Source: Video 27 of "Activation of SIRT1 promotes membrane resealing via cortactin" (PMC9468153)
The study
The authors injure the plasma membrane of cultured cells and isolated mouse muscle fibres with a laser, film them, and test what the deacetylase SIRT1, its activator resveratrol and the actin-binding protein cortactin do in membrane resealing.

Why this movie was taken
It belongs to a set comparing vehicle and resveratrol in C2C12 mouse myoblasts given control or cortactin siRNA for 48 h. This one should be control siRNA with vehicle (DMSO); that it is vehicle rather than resveratrol is inferred from video order, as the file has no label. Green is FM 1-43, a membrane-impermeable fluorescent dye in the medium, used to follow dye entry into injured cells. Single confocal view, 100x objective. A 1 x 1 µm spot was irradiated at 405 nm, 15 times over about 20 s; sites were chosen near the middle of concave, free cell edges. By the methods, images were taken every 5 s for 20 s before injury, during or just after it, and for 4 min afterwards. No clock or scale bar is visible.

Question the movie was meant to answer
Does FM 1-43 fluorescence change in the irradiated cell, where, and over what time?

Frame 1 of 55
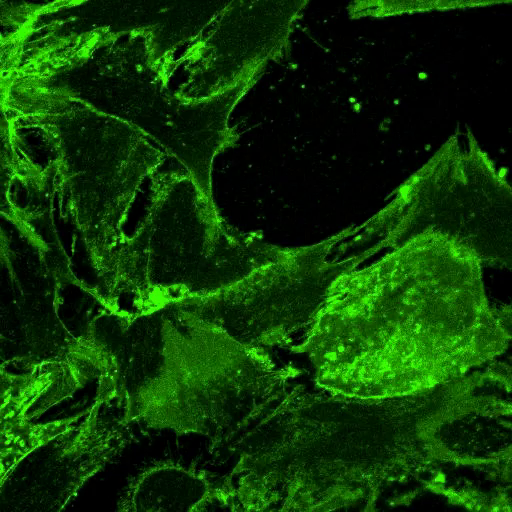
These are C2C12 myoblasts, muscle precursors spread in a near-confluent sheet around a cell-free gap. FM 1-43 in the medium inserts into the outer leaflet of the plasma membrane and fluoresces strongly only in lipid, so an intact cell is outlined while its interior stays dim. A breach would let dye reach the internal membranes, and the signal should build up around the wound until the membrane reseals. In other cells, calcium entering through the hole drives repair through vesicle fusion, annexins and actin remodelling. Cortactin, which stabilises branched actin, should still be present here, making this the presumed vehicle baseline.

The myoblasts bordering the gap appear intact. Dye traces a thin, continuous line along their smooth concave edges, which are probably held under tension by actin between adhesion points, and the cytoplasm behind is dark. Fine protrusions reach into the gap from one edge. Signal is stronger where cells overlap or fold their membranes.

A few cells are already bright inside, notably a large one with many puncta below the gap. It may have endocytosed dye, been leaky beforehand, or have its surface membrane in the focal plane, so prior brightness alone does not mark the laser target. No localised wound signal is visible yet.

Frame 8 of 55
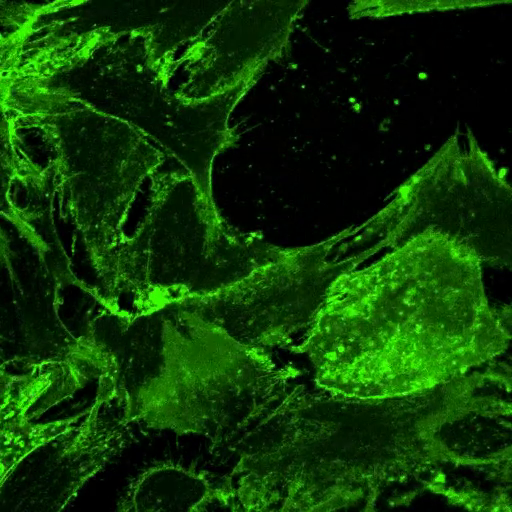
One myoblast on the concave edge has now been hit by the laser and its membrane barrier has begun to fail. Through frame 5 nothing changes. At frame 6 the narrow arm behind its free edge abruptly loses almost half its FM 1-43 signal, and the dimming spills across the cell border onto the neighbour. A loss that ignores cell boundaries is best read as photobleaching by the 405 nm beam, so it marks the injury in time and place.

Dye then enters. By frames 7 and 8 a small patch just inside the smooth edge brightens, ending roughly a third above its starting level, while the rest of the arm is still recovering. Bleached surface membrane could regain its old brightness by taking fresh dye from the medium, but a rise above it suggests that dye has crossed a breach at the edge and is binding membranes inside.

The neighbour stays dark and the large punctate cell holds its signal, so that cell's brightness is not an ongoing leak and probably reflects endosomes or surface folds. The filopodium-like processes on the cell's protrusive tuft keep their reach.

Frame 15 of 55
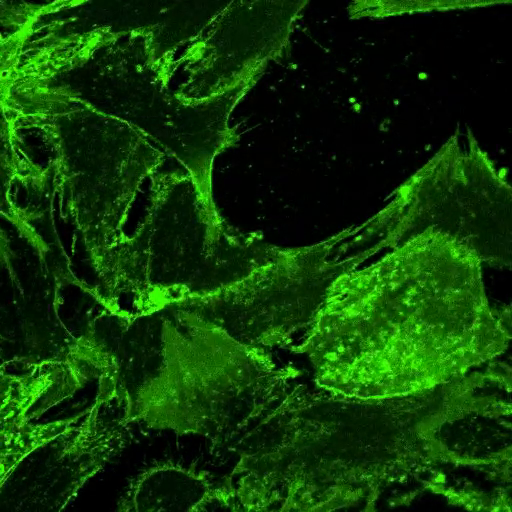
The breached myoblast is now loading FM 1-43 quickly, and the dye spreads inward from the free edge. The patch that began against the concave edge crosses the full width of the narrow arm by about frame 11, as far as the border with the neighbour, and then extends both toward the cell body and toward the arm's far end. Signal inside the arm roughly doubles over these 35 s at the stated frame interval and has passed well beyond its level before injury, so this is entry and not just recovery from bleaching.

The neighbour across the border stays dark, so the leak belongs to one cell. No hole is resolved and the edge still looks continuous, as expected for a breach smaller than the optics can separate.

The haze is diffuse and fades toward the cell body. Dye probably partitions into nearby internal membranes, such as ER and vesicles, as it arrives, which would slow its spread. Thickening of the arm could add some signal, but the edge barely moves.

The signal is still climbing, so resealing cannot yet be inferred.

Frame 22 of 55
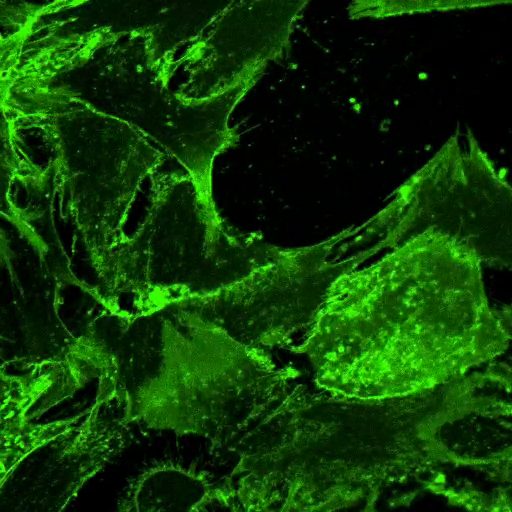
The injured myoblast keeps loading with FM 1-43, so over these roughly 35 s resealing has not visibly stopped dye accumulation. The narrow arm behind the concave edge grows steadily brighter, until its interior nearly matches the membrane outline, and a weaker haze reaches a little further toward the cell body. Most of that body stays dark. This steep gradient suggests that internal membranes near the breach capture dye faster than it can spread, helped by the arm's small volume.

The edge neither retracts nor blebs, and the arm hardly changes width, so thickening or contraction explains little of the rise. The cell seems to be coping with a small leak rather than collapsing. Vesicle fusion and cortactin-supported actin assembly may be under way at the wound, but FM 1-43 cannot show them. Dye already inside could also keep binding after closure, so a continuing rise doesn't prove the hole is still open. A plateau would be the first hint of resealing.

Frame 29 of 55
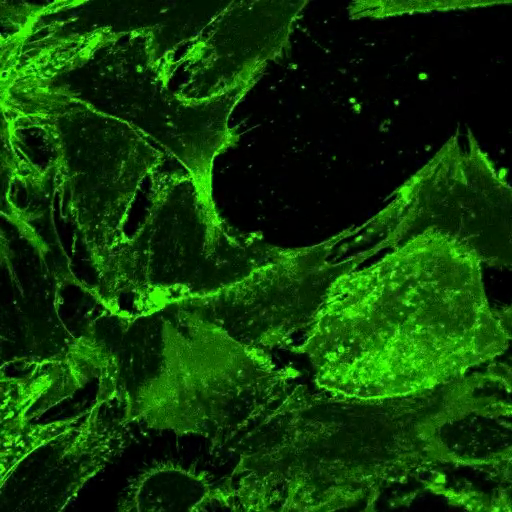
The injured myoblast is still accumulating FM 1-43, so there is no clear plateau yet to suggest resealing. Over these roughly 35 s, the arm behind the concave edge fills in further. Its brightest zone, previously concentrated in the narrowest part, now extends a short way toward the cell body, while most of the body remains dark. Dye is probably occupying binding sites on membranes near the breach first, then reaching those slightly farther away, either through continued entry or by redistribution of dye already inside. The narrowest part is now close to display saturation, so the fainter advancing margin is the better place to look for slowing.

The cell keeps its shape and its free edge stays smooth, which argues against collapse or strong contraction around the wound. Neighbouring cells, including the large punctate one, show no comparable gain, so the dye loading remains specific to this cell rather than reflecting a general rise in staining.

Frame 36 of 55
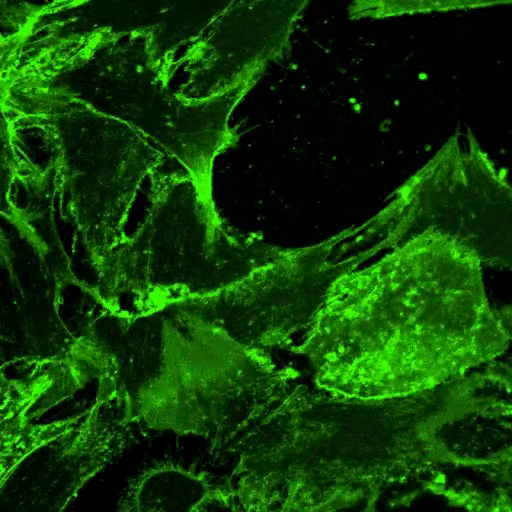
The injured myoblast keeps gaining FM 1-43, and the stain now pushes further toward the cell body. Summed over the wounded region, the gain in these roughly 35 s is about the same as in the interval before. The core of the arm rises more slowly, but it is close to the display limit, so its levelling can't be read as resealing. The unsaturated margin keeps brightening, and the densely stained zone advances further into the base of the arm than it did over the previous interval.

Dye is also reaching membranes on both sides of the wound. The far end of the arm still brightens, though less steeply, and the protrusive tuft and the cytoplasm at its base, along the same free edge, brighten clearly. A local source with binding along the way would do this: nearby membranes fill first and later dye goes on to more distant sites. Redistribution of dye already inside could contribute, so the advance does not by itself prove that the hole is open.

Most of the cell body remains dark and the concave edge keeps its shape, so the cell shows no sign of collapse.

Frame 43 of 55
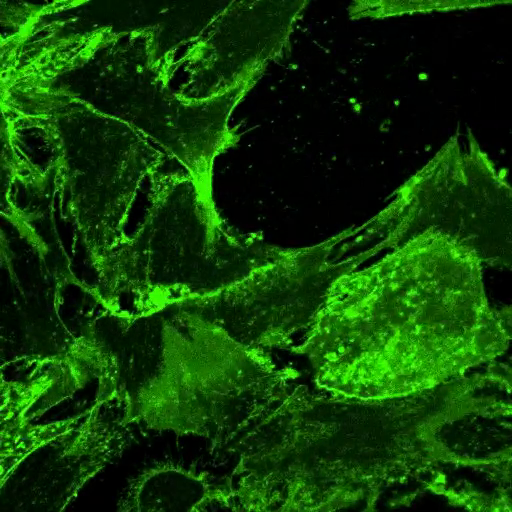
The injured myoblast has not stopped loading FM 1-43. The core of the arm is nearly flat because much of it sits at the display limit, but the dimmer regions that can still register dye keep rising. The margin toward the cell body brightens as fast as in the preceding interval, and the densely stained zone creeps further into the base of the arm. The tuft and the cytoplasm beneath it gain at much the same pace as before, well above the slow drift of staining in neighbouring cells.

The far end of the arm is the exception: its rise is slowing although it is mostly below the display limit. This short terminal compartment may be approaching binding equilibrium with the stained region beside it, while the larger cell body still offers empty membranes.

The region as a whole therefore shows no plateau that could be taken as resealing. Continued entry through a small opening fits, and so does movement of trapped dye outward from the saturated core, which would raise the margin without new entry. The smooth edge shows neither a bleb nor retraction.

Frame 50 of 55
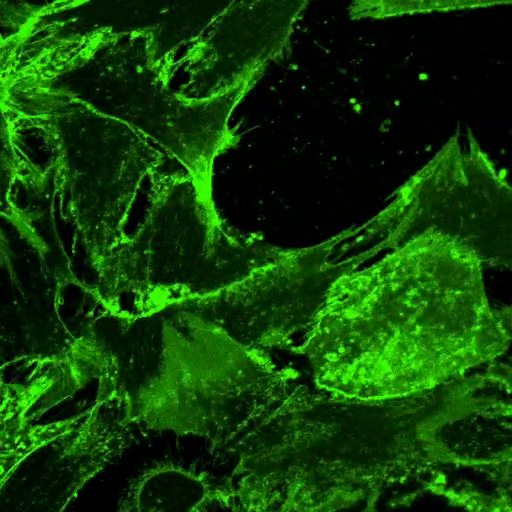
The injured myoblast continues to load FM 1-43 away from the wound, though the overall gain is now slower. The margin toward the cell body and the cytoplasm at the base of the tuft brighten at about the same rate as in the preceding 35 s. The tuft itself still gains but less steeply, and the far end of the arm is close to level. The core shows no further rise, which says little because much of it is at the display limit.

This mixed pattern fits a leak that is shrinking but not clearly shut. It also fits a closed wound whose trapped dye keeps redistributing from the loaded arm to emptier membranes. The persistent rise in unsaturated regions makes a completed, stable plateau the weaker reading, and the steep gradient into the mostly dim body shows that membranes near the wound, the arm's narrow shape or both still restrict spread.

Neighbouring cells hold nearly steady, so the late gain belongs to the injured cell. The smooth concave edge and the attached tuft show that it keeps its shape. How cortactin or vesicle fusion contributed cannot be read from dye alone.

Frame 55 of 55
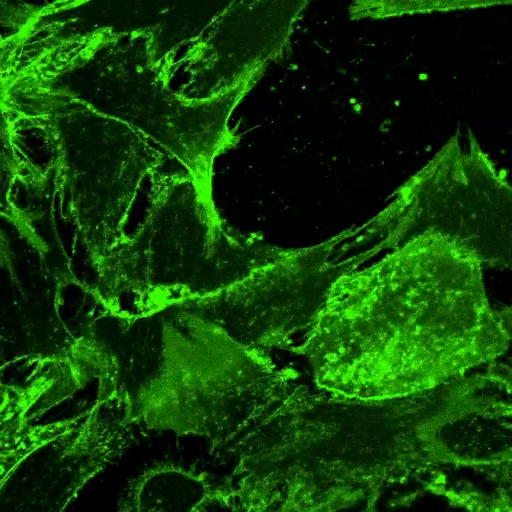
The injured myoblast is still gaining FM 1-43 when the recording ends. Over this last 25 s or so the margin toward the cell body and the base of the tuft go on brightening at about their earlier rates, and the tuft gains a little more. The far end of the arm has almost levelled, and the saturated core cannot show whether it has. Most of the cell body remains dim, and the smooth concave edge and the tuft persist.

Across the movie, dye entered one cell just behind its free edge right after the bleaching that marked the laser hit, filled the arm quickly, then spread more slowly toward the body and along the edge to the tuft. Loading slowed step by step without reaching a general plateau by about 4 min after injury. This course fits partial repair that narrowed the wound, with a residual leak, or a closed wound from which trapped dye is still redistributing. Gradual filling of binding sites would also slow the rise. Full resealing is not shown. Whether cortactin shaped this outcome can only be judged against the knockdown and resveratrol movies.

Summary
FM 1-43 marks the surface of intact myoblasts and reveals a breach when it reaches internal membranes. Frames 1 to 5 are a stable baseline. At frame 6 the narrow arm of one cell bordering the gap, with a rim of its neighbour, abruptly dims by up to about half, which is best read as photobleaching by the injury laser. At frames 7 and 8 dye appears as a small patch just inside the free edge. By about frame 11 it spans the arm, and by frame 15 it spreads toward both the cell body and the arm's far end.

Loading is fastest over the first 45 s or so after frame 6 and then slows gradually. The core of the arm seems to level by about frame 43, but much of it is at the display limit. The unsaturated margin toward the cell body and the base of the tuft rise at a nearly constant rate to frame 55, while the far end of the arm almost levels. Capture by internal membranes probably keeps the stain concentrated near the wound. The edge stays smooth and the adjoining neighbours show no comparable gain. The wound may have narrowed, but continued entry, redistribution of trapped dye and binding equilibrium cannot be separated here.

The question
Yes. FM 1-43 fluorescence rises in the irradiated myoblast, identified by the local bleaching at frame 6. The rise starts just behind the concave free edge by frame 7, within about 5 s at the stated interval, fills the arm within about 25 s, then spreads toward the cell body and tuft. It continues, more slowly, for the roughly 4 min that follow. Times are best counted from frame 6, because the 20 s of irradiation may fall between two frames. In another myoblast study a plateau in dye counted as successful repair and an unabated rise as failure (PMC7432481). This cell slows without a general plateau, so the movie does not establish that or when the membrane resealed, and it cannot show a cortactin or resveratrol effect alone.

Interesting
1. The tuft on the injured cell's edge, away from the arm, starts to brighten by about frame 22 and nearly doubles its starting signal by frame 55. Dye may be reaching its internal membranes, or the tuft may be folding or gathering surface membrane. The brightening is certain, its cause is not. A cytosolic volume marker, actin reporter and z-stacks would help separate these.

2. The two sides of the wound behave differently late on: the far end of the arm almost levels while the body side keeps gaining. The short end may simply have filled, while empty membranes in the body still draw dye from the arm. The difference is clear, the mechanism is only moderately likely. Bleaching the loaded arm, or removing dye from the medium late in the recording, would separate redistribution from continued entry.

3. The concave edge neither retracts nor bulges visibly. In earlier work on C2C12 cells, vesicles gathered at the wound and formed a convex patch in controls, but the membrane stayed concave when SIRT1 was inhibited (PMC6594621). No such patch is seen here, which may mean a smaller wound, a patch outside the focal plane or weaker repair. The stability is clear, the explanation is speculative. Z-stacks with actin and vesicle markers during injury would test it.

